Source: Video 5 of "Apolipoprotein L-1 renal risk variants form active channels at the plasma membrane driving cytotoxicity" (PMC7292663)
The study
APOL1 is a human protein that forms ion channels in trypanosome parasites. Two of its variants, G1 and G2, are linked to kidney disease. The authors express APOL1 variants in cultured mammalian cells and study ions, protein trafficking and cell health.

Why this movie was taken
To vary the ions outside cells expressing G2. CHO cells were co-transfected for 24 h with RUSH-G2 and the cytoplasmic calcium sensor GCaMP6f (green, brighter when calcium rises). RUSH holds G2 in the endoplasmic reticulum until biotin releases it; 80 µM biotin was added before imaging. Nine panels: each row is one medium, with three different fields. Top: 150 mM Na+. Middle: 85 mM Na+ and 65 mM choline+. Bottom: 85 mM Na+ and 65 mM K+. Live widefield imaging, one image every 5 min. The printed clock counts hours to be added to 0.5 h after biotin, running from 0 to 11. Scale bar 100 µm.

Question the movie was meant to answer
How does the calcium signal in G2-expressing cells behave over time after biotin, and does it differ when part of the sodium outside is replaced by choline or potassium?

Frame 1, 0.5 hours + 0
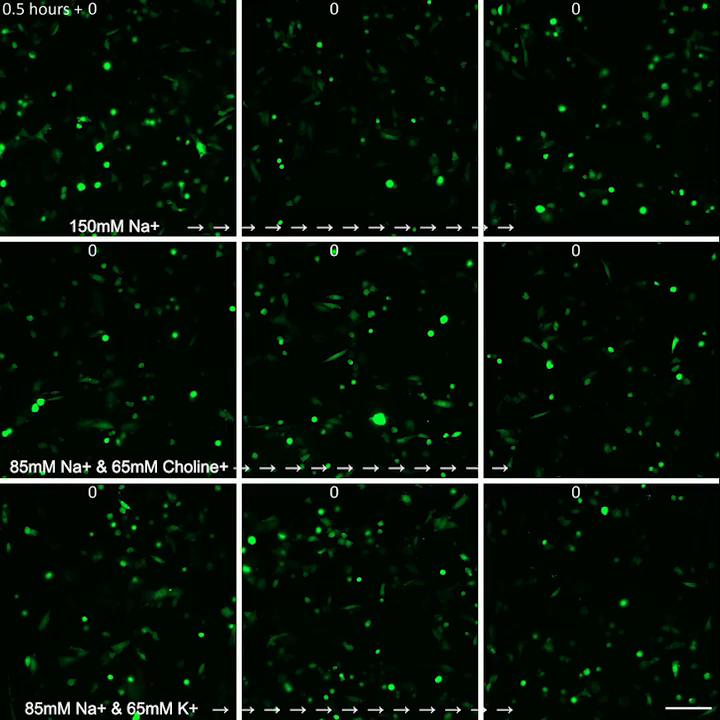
These CHO cells carry two introduced proteins: G2, parked in the endoplasmic reticulum by the RUSH hook, and GCaMP6f, which reports calcium in the cytoplasm. Cells normally hold cytoplasmic calcium near 100 nM against millimolar levels outside by pumping it out or into the ER, while the Na+/K+ pump keeps sodium low and potassium high inside. Biotin frees G2 to travel through the Golgi toward the plasma membrane, where a cation channel could dissipate these gradients. Choline, usually a poor permeant of cation channels, tests the effect of reducing sodium; potassium restores a permeant ion but also depolarises the cells and weakens the outward potassium gradient.

Half an hour after biotin, much of the released G2 is probably still in the secretory pathway; G2 itself is not visible here. Most detectable cells are still dim, and many are spindle-shaped or spread, as expected of attached cells with low calcium. A scattered minority is round and bright in all three media, so no clear ionic difference exists yet. Those cells may already be calcium-loaded or stressed, but strong sensor expression, or rounding for division, which thickens the cell in widefield, could also make them bright. Each cell's later change will therefore tell more than its starting brightness.

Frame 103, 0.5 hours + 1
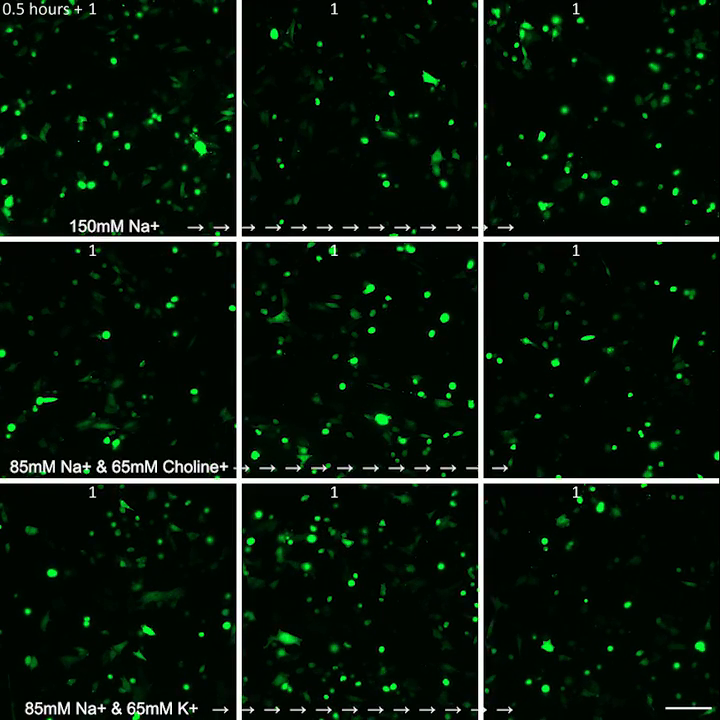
Individual cells are beginning to lose control of cytoplasmic calcium, one at a time and in all three media. Several spread, attached cells that were dim at the start now show strong GCaMP6f signal, including a broad cell in the middle potassium field that brightened late in this interval and polygonal cells in the middle sodium and choline fields. Because they brightened while still spread, thickening by rounding cannot explain it; a real calcium rise is more likely. Most other cells stay dim.

The scatter in timing probably reflects how much G2 each cell made and how fast it was exported. The rise fits early G2 channels reaching the surface, but calcium released from the ER, or ordinary transients, could look similar; the polygonal choline cell already dims a little after its first peak. Bright cells became about 1.6 to 1.8 times as numerous in every medium, so neither substitution has prevented or clearly delayed these first responses.

In the left potassium field, a faint blurred body beside a round bright cell gradually became as bright as its neighbour. It was present from the start, so this is a second round cell settling into focus or gaining calcium, and not a division.

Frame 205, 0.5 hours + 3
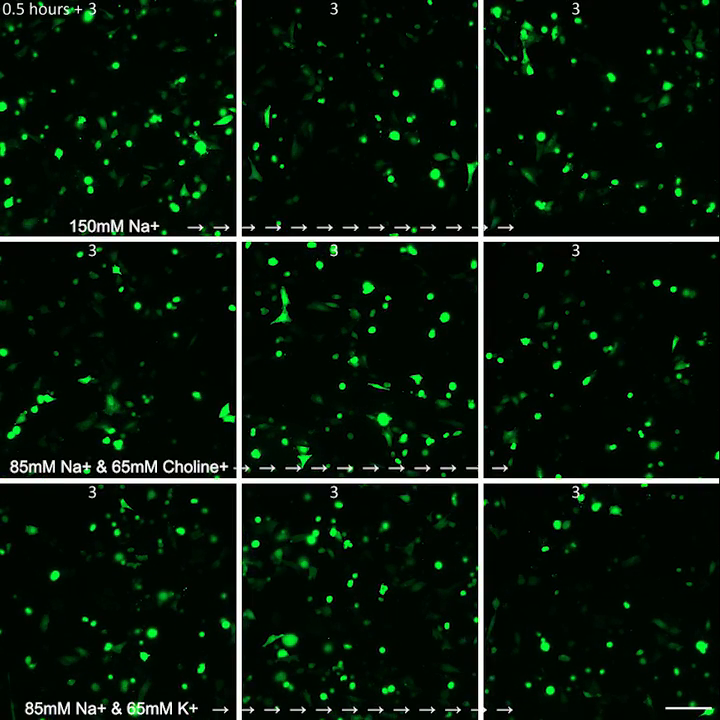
G2-expressing cells now follow a recognisable course: calcium rises first, then the cell lets go of its spread shape and becomes a sphere that looks swollen. The polygonal cell in the middle sodium field rounded within about 20 min of its bright peak, a spindle in the same field stayed bright and spread for about half an hour before rounding, and a spindle in the right choline field did the same. The broad cell in the middle potassium field turned directly into a sphere about 28 µm across, nearly twice as wide as the small round cells around it. Calcium-driven contraction and loss of adhesion could release the spread shape, but that width suggests sodium entry, with chloride and water, is already adding volume.

New cells keep entering this course singly. In the choline fields, a large pair or branched cell brightened again after an earlier, partial rise, while a spread cell at the edge of the left field brightened within the second hour. A few bright round cells vanished in sodium and choline, through detachment or lysis.

One exception shows that rounding does not require a calcium rise: in the left potassium field, a large dim cell, or overlapping cells, drew in to a blurred sphere within about half an hour while its total signal stayed the same. Otherwise cells respond in all three media, with no clear difference yet, and the order supports lasting calcium overload over brief transients.

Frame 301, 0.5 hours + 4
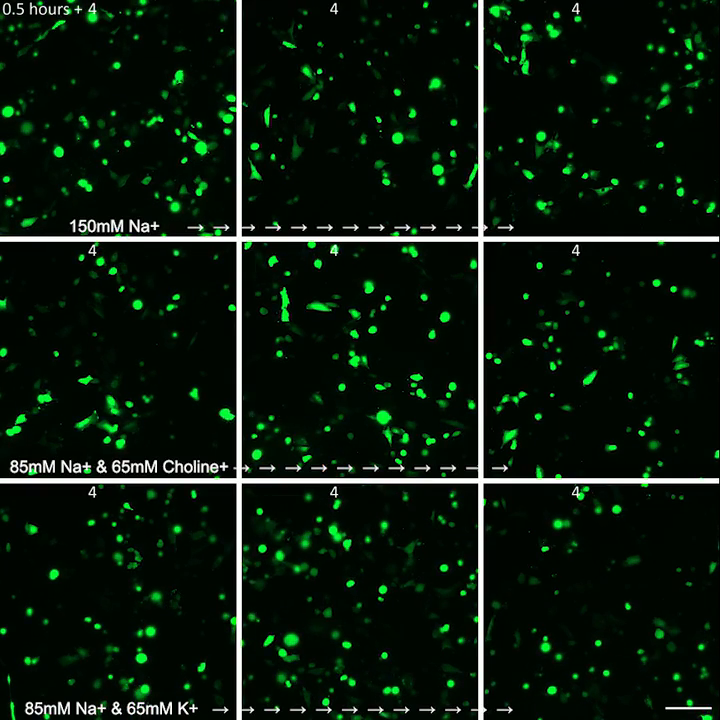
More cells are losing calcium control while earlier responders go on swelling, so the population is spread along one course rather than responding in step. In sodium and choline, several dim, attached cells now show strong GCaMP6f signal: elongated cells in the left and middle sodium fields, a spindle cell in the middle choline field and spread cells in the other two choline fields. Two rounded cells in the middle sodium field widened from about 23 to 26 µm, which for a sphere is roughly 1.4 times the volume and fits cation entry with chloride and water. The spread choline cell at the edge of the left field rounded within the first half of the hour, with a second cell beside it, and the large branched body drew in its broad end and split into two touching parts. A triangular choline cell drew in to a compact body but kept its full signal, so it contracted with its membrane intact.

The media now diverge. The area covered by bright cells grew by roughly 35 to 40% in sodium and choline but only about 14% in potassium, and large bright bodies more than doubled in sodium and doubled in choline, while rising only from five to seven in potassium. New cells still brighten in potassium, so fewer are enlarging rather than none responding. Depolarisation weakening the electrical pull on calcium could explain the lag, though uneven fields could mimic it. Choline shows no such lag, so less sodium alone is not obviously protective.

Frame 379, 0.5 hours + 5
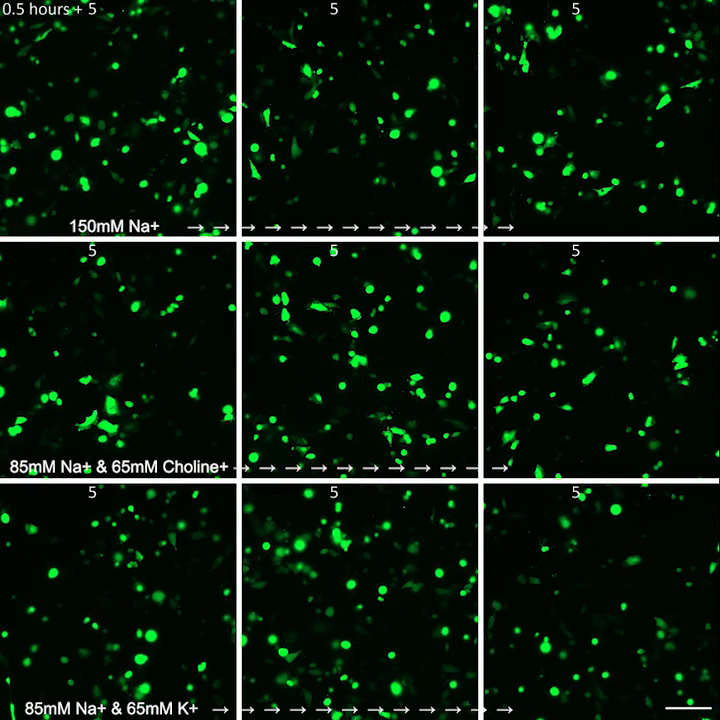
Swollen, calcium-loaded cells are now beginning to burst, while others in all media are still losing calcium control one by one. In the middle choline field, a very large bright cell, about 29 µm across, emptied between two images five minutes apart and left a ragged remnant in place. The swollen sphere in the middle potassium field dimmed to a faint disc of the same width and was gone within about 15 min, and a large sphere in the left sodium field vanished between consecutive images. Residue, and a disc that fades without widening, mean the soluble sensor escaped through a failed membrane; a cell that merely came loose would take its signal with it.

In the right sodium field, a spindle cell and two spread, angular cells now show strong GCaMP6f signal, and spread neighbours in the left and right choline fields brightened. The branched structure in the middle choline field drew apart into separate compact bodies, so it was probably several touching cells, while its elongated neighbour became ragged.

Potassium still lags. Its fields hold about half as many large bright bodies as sodium or choline, and about half as many bright cells that are spread or irregular; most are round and bright or spread and dim. This fits a slower load when potassium is raised, but the loss in its middle field shows that it does not prevent lysis.

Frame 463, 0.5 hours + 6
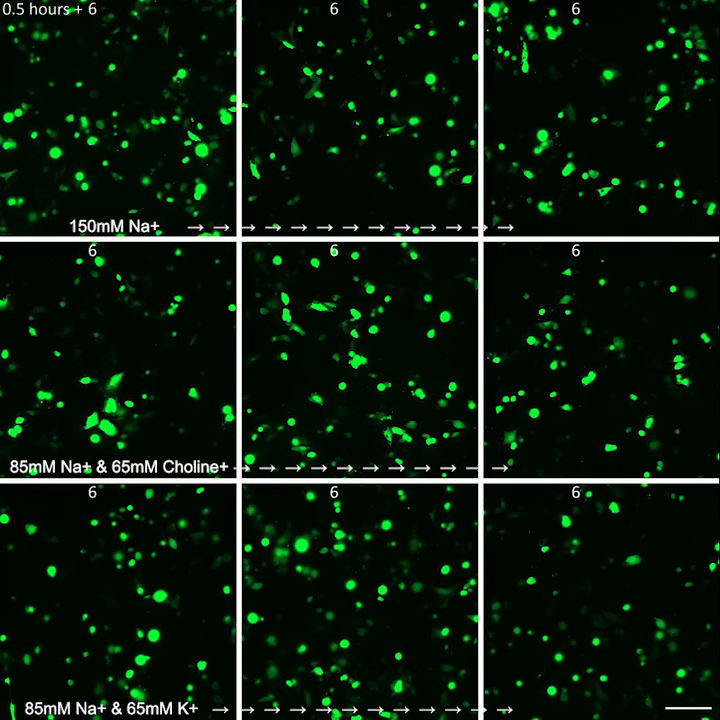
Swelling and bursting continue in sodium and choline, while potassium cells begin to catch up. In the right choline field, a small bright cell widened from about 14 to 19 µm, mostly within ten minutes, and went on enlarging as a sharply outlined sphere; a round cell in the middle potassium field also enlarged. Cation entry with chloride and water through G2 channels would explain this, although a cell lifting off the substrate could also look wider in widefield.

Membranes also fail. In the middle sodium field, the earlier large sphere shrank and then faded to a faint patch within about ten minutes, and an elongated bright cell lost its signal almost at once, leaving a dim ghost of its own shape. That cell therefore lysed without first becoming a sphere, so swelling to full roundness is not required.

Attached cells that were bright an hour ago have partly drawn in: a spindle and an angular cell in the right sodium field shortened, and ragged cells in the left choline cluster contracted as a neighbour brightened. In the left potassium field, the large round cell that had stayed dim for hours brightened, and a bright cluster in the middle field became smaller. Bright area grew about 15% in potassium but under 5% in the other media, so raised potassium appears to delay the response rather than prevent it.

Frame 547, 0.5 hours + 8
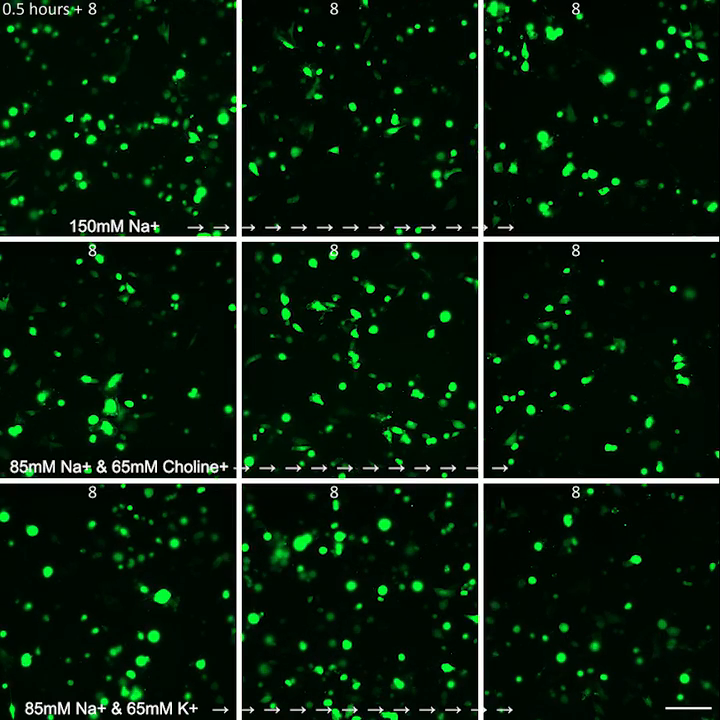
Potassium cells now swell in numbers, while sodium and choline lose cells about as fast as they gain them. Large bright bodies doubled in the potassium fields, from 11 to 22, and the bright area there grew about 17%, against almost no change in sodium and a fall of about 8% in choline. A cell near the edge of the left potassium field became a larger, bright sphere, another in the same field brightened and enlarged within about 20 min, and round cells in the middle field widened. Raised potassium shrinks the gradient for potassium loss, so sodium and chloride entry may be less offset and water could follow. Lifting out of focus could mimic some of this, but not easily the sharper, brighter outlines.

In sodium, swollen cells fail. The large sphere in the middle field faded over about 20 min with its outline unchanged, as expected when sensor leaks from a cell that stays in place, and one in the left field dimmed to a diffuse patch. In the left choline cluster, a broad, ragged cell rounded abruptly early in the interval while its neighbour drew in, and the long bright structure in the right sodium field narrowed into compact, still touching bodies, so it was probably several cells.

Few bright potassium cells remain spread or irregular, so most that load with calcium there round up.

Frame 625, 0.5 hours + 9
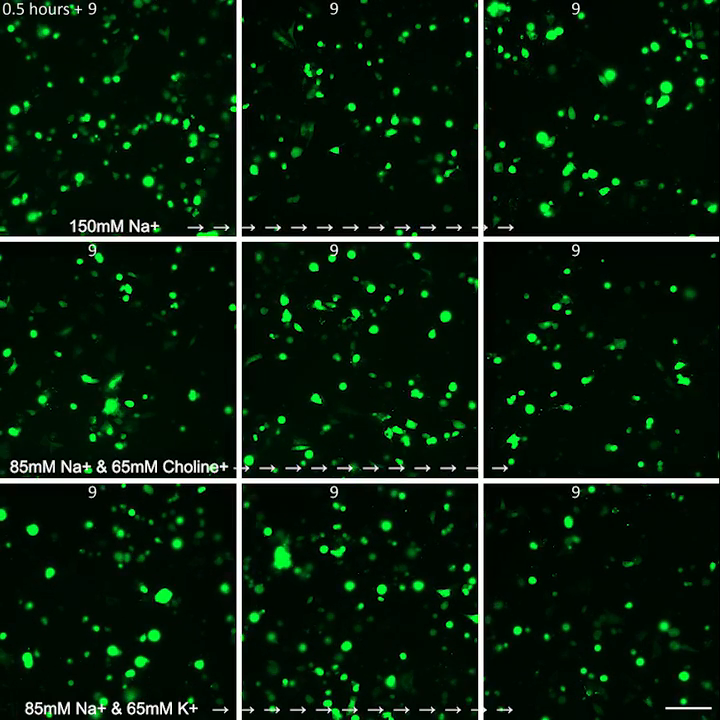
Lysis now reaches all three media, and calcium-loaded cells lose their GCaMP6f signal in place instead of simply contracting. In the right potassium field, a compact bright cell dimmed to a disc of the same outline within about 20 min, leaving only the dim, spread cell that had lain beside it, and a round cell nearby faded in the same way. In the left choline cluster, one round cell emptied between images and left a faint ghost, and its neighbour shrank late in the interval to a smaller bright body with dim residue. Sodium spheres in the left field also faded to dim patches. An unchanged outline and remaining residue favour membrane rupture, which lets the soluble sensor escape, over detachment.

In the middle potassium field, a large bright pair emptied within about 15 min midway, and the adjacent diffuse cluster brightened during the same 20 min or so and became compact. Material released by the bursting pair, such as ATP, could have triggered calcium entry in its neighbours, but coincidence or loose cells settling into focus could look the same.

Spheres in the right sodium field became larger or sharper, so swelling is not specific to potassium. Potassium nevertheless holds the most large bright bodies, 19 against 13 in sodium and 15 in choline, although the losses there show that raised potassium does not ensure survival.

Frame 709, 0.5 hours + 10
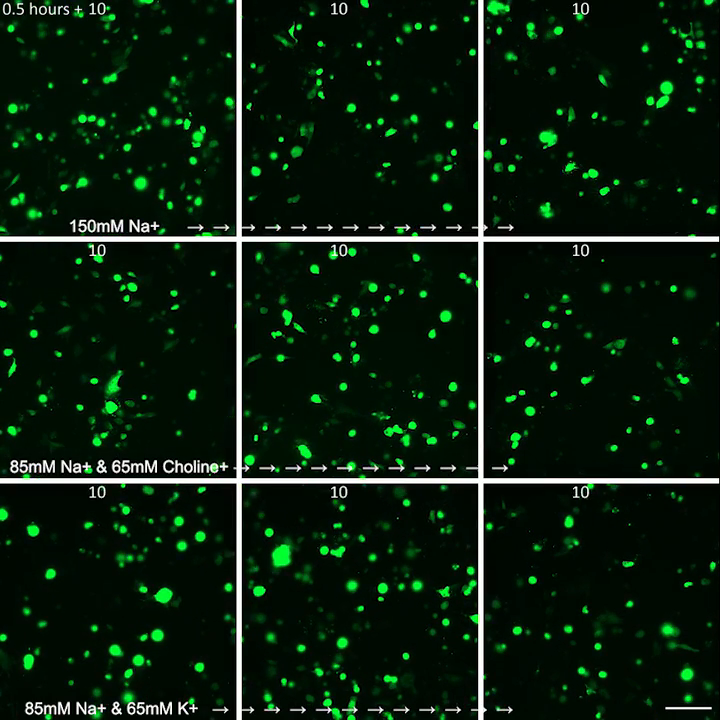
Injury is still spreading to attached cells while earlier casualties break up, so the population remains out of step about ten hours on. In the middle choline field, a dim spread cell beside a bright round one brightened around mid-hour and was drawn into a compact body by the end, repeating the sequence of calcium rise and then contraction within an hour. A spread cell in the middle sodium field also brightened while still attached, and the elongated cell in the left choline cluster became brighter while its neighbour tightened, with small bodies around it that may be blebs or debris.

In the right sodium field, a large bright sphere emptied within about ten minutes, leaving a faint patch, and elsewhere in that field a compact cell turned ragged while keeping its signal. The abrupt loss with residue favours membrane failure with sensor escape over drifting away.

Potassium cells remain mostly round: one newly bright oval cell in the left field became a sphere within about half an hour, and a sphere in the right field widened with softer edges, so focus may contribute there. Losses now separate the media. Large bright bodies fell to 10 in sodium and 8 in choline but stand at 23 in potassium, where bright area is still growing. Swollen potassium cells are therefore keeping their sensor longer, which points to slower lysis.

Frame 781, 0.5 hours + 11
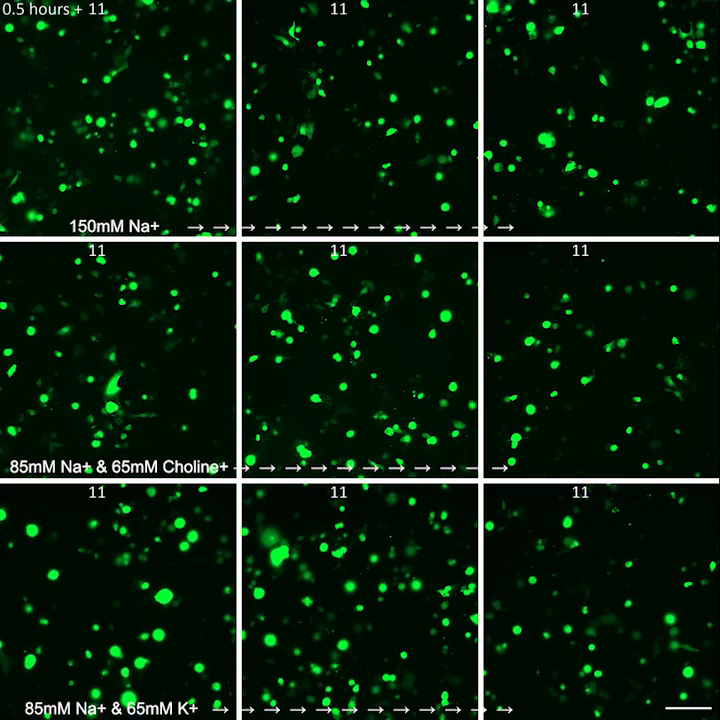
By about 11.5 hours after biotin, G2-expressing cells are still failing one at a time in all three media. In the left choline cluster, the elongated attached cell brightened and narrowed to a smooth crescent over the hour. A spindle cell in the middle choline field became bright and compact within about half an hour, and a small dim body, probably two touching cells, brightened in the middle sodium field. A large sphere in the right sodium field paled to a disc with its outline unchanged and was gone in about ten minutes, leaving its neighbour in place, so it probably lysed; another in the left sodium field dimmed more slowly.

In the middle potassium field, by contrast, a bright sphere widened into a faint halo while the adjacent cluster shrank. Leaked sensor would disperse, so this is probably a cell lifting out of focus. Other potassium spheres appeared or sharpened, by swelling, calcium rise or settling into focus.

Neither substitution prevents calcium overload and rounding. The bright area has fallen about 20% from its peak in sodium and choline but is at its highest in potassium, which keeps 21 large bright bodies against five and seven. Raised potassium thus appears to slow the course and the final lysis, without matched G2-free controls in these media to show that the cells are healthier.

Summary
Biotin frees G2 from the endoplasmic reticulum. If it then forms cation channels at the plasma membrane, calcium can enter down a steep gradient and sodium entry can upset cell volume. GCaMP6f reports the calcium; neither G2 nor current is visible. At clock 0 most cells were dim, with similar numbers of bright round ones in every medium. By 1 h single spread cells had brightened, and by 3 h several had rounded and enlarged to spheres of 22 to 29 µm, so calcium usually rose before shape was lost, and swelling followed directly. More cells followed out of step, probably because G2 dose and export varied. From about 5 h swollen cells lysed: they paled within 5 to 20 min at unchanged outline or left residue, as expected when soluble sensor escapes. Other cells contracted and stayed bright. Signal stayed high until loss, which suggests lasting overload rather than brief signalling.

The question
Largely answered. GCaMP6f signal rises cell by cell, stays high, and is lost when cells burst. Replacing 65 mM sodium with choline changes the overall time course little: in all sodium and choline fields the bright area was near its maximum by 4 to 6.5 h, and most had lost a fifth to a third by 11 h. Raised potassium delays the course: its three fields came near their maximum only at 7 to 9.5 h and kept at least 94% of it. Large bright bodies peaked near 5 to 6 h in sodium and choline (about 20) and fell to five and seven, but reached about 22 in potassium at 8 h and stayed there. So potassium does not prevent calcium overload or swelling; it postpones swelling and slows lysis. Depolarisation, which weakens the pull on calcium, is a likely but untested reason. Three fields per medium, uneven expression and focus limit confidence. This movie has no G2-free, calcium-free or unreleased control; in a companion movie in CHO cells, G2 without biotin did not swell or burst. The source of calcium is not shown, and ER release has been proposed for G1 in HEK293 cells (PMC10904047).

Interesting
1. A round cell in the middle choline field stays bright throughout while widening steadily from about 18 to 26 µm without bursting. Calcium load and slow swelling can be tolerated for many hours in some cells. Signal saturation makes the size approximate. Choline, if it cannot pass the channel, may slow swelling; confocal volume measurements with a membrane-integrity dye would test this.

2. A large dim cell, or group, in the left potassium field rounds at about 2.5 h with no change in total signal, brightens only at 6 to 7 h, and remains at 11 h. Rounding can therefore come hours before the calcium rise, perhaps because depolarisation delays calcium entry. It is one example. Voltage and calcium imaging in the same cells would test it.

3. In the middle potassium field, a cluster brightens during the same 20 min in which the adjacent swollen pair empties. A bursting cell, perhaps through released ATP, could spread calcium signals, but coincidence or focus is equally plausible. Confidence is low. Spatial timing analysis and apyrase or purinergic blockers would distinguish these.

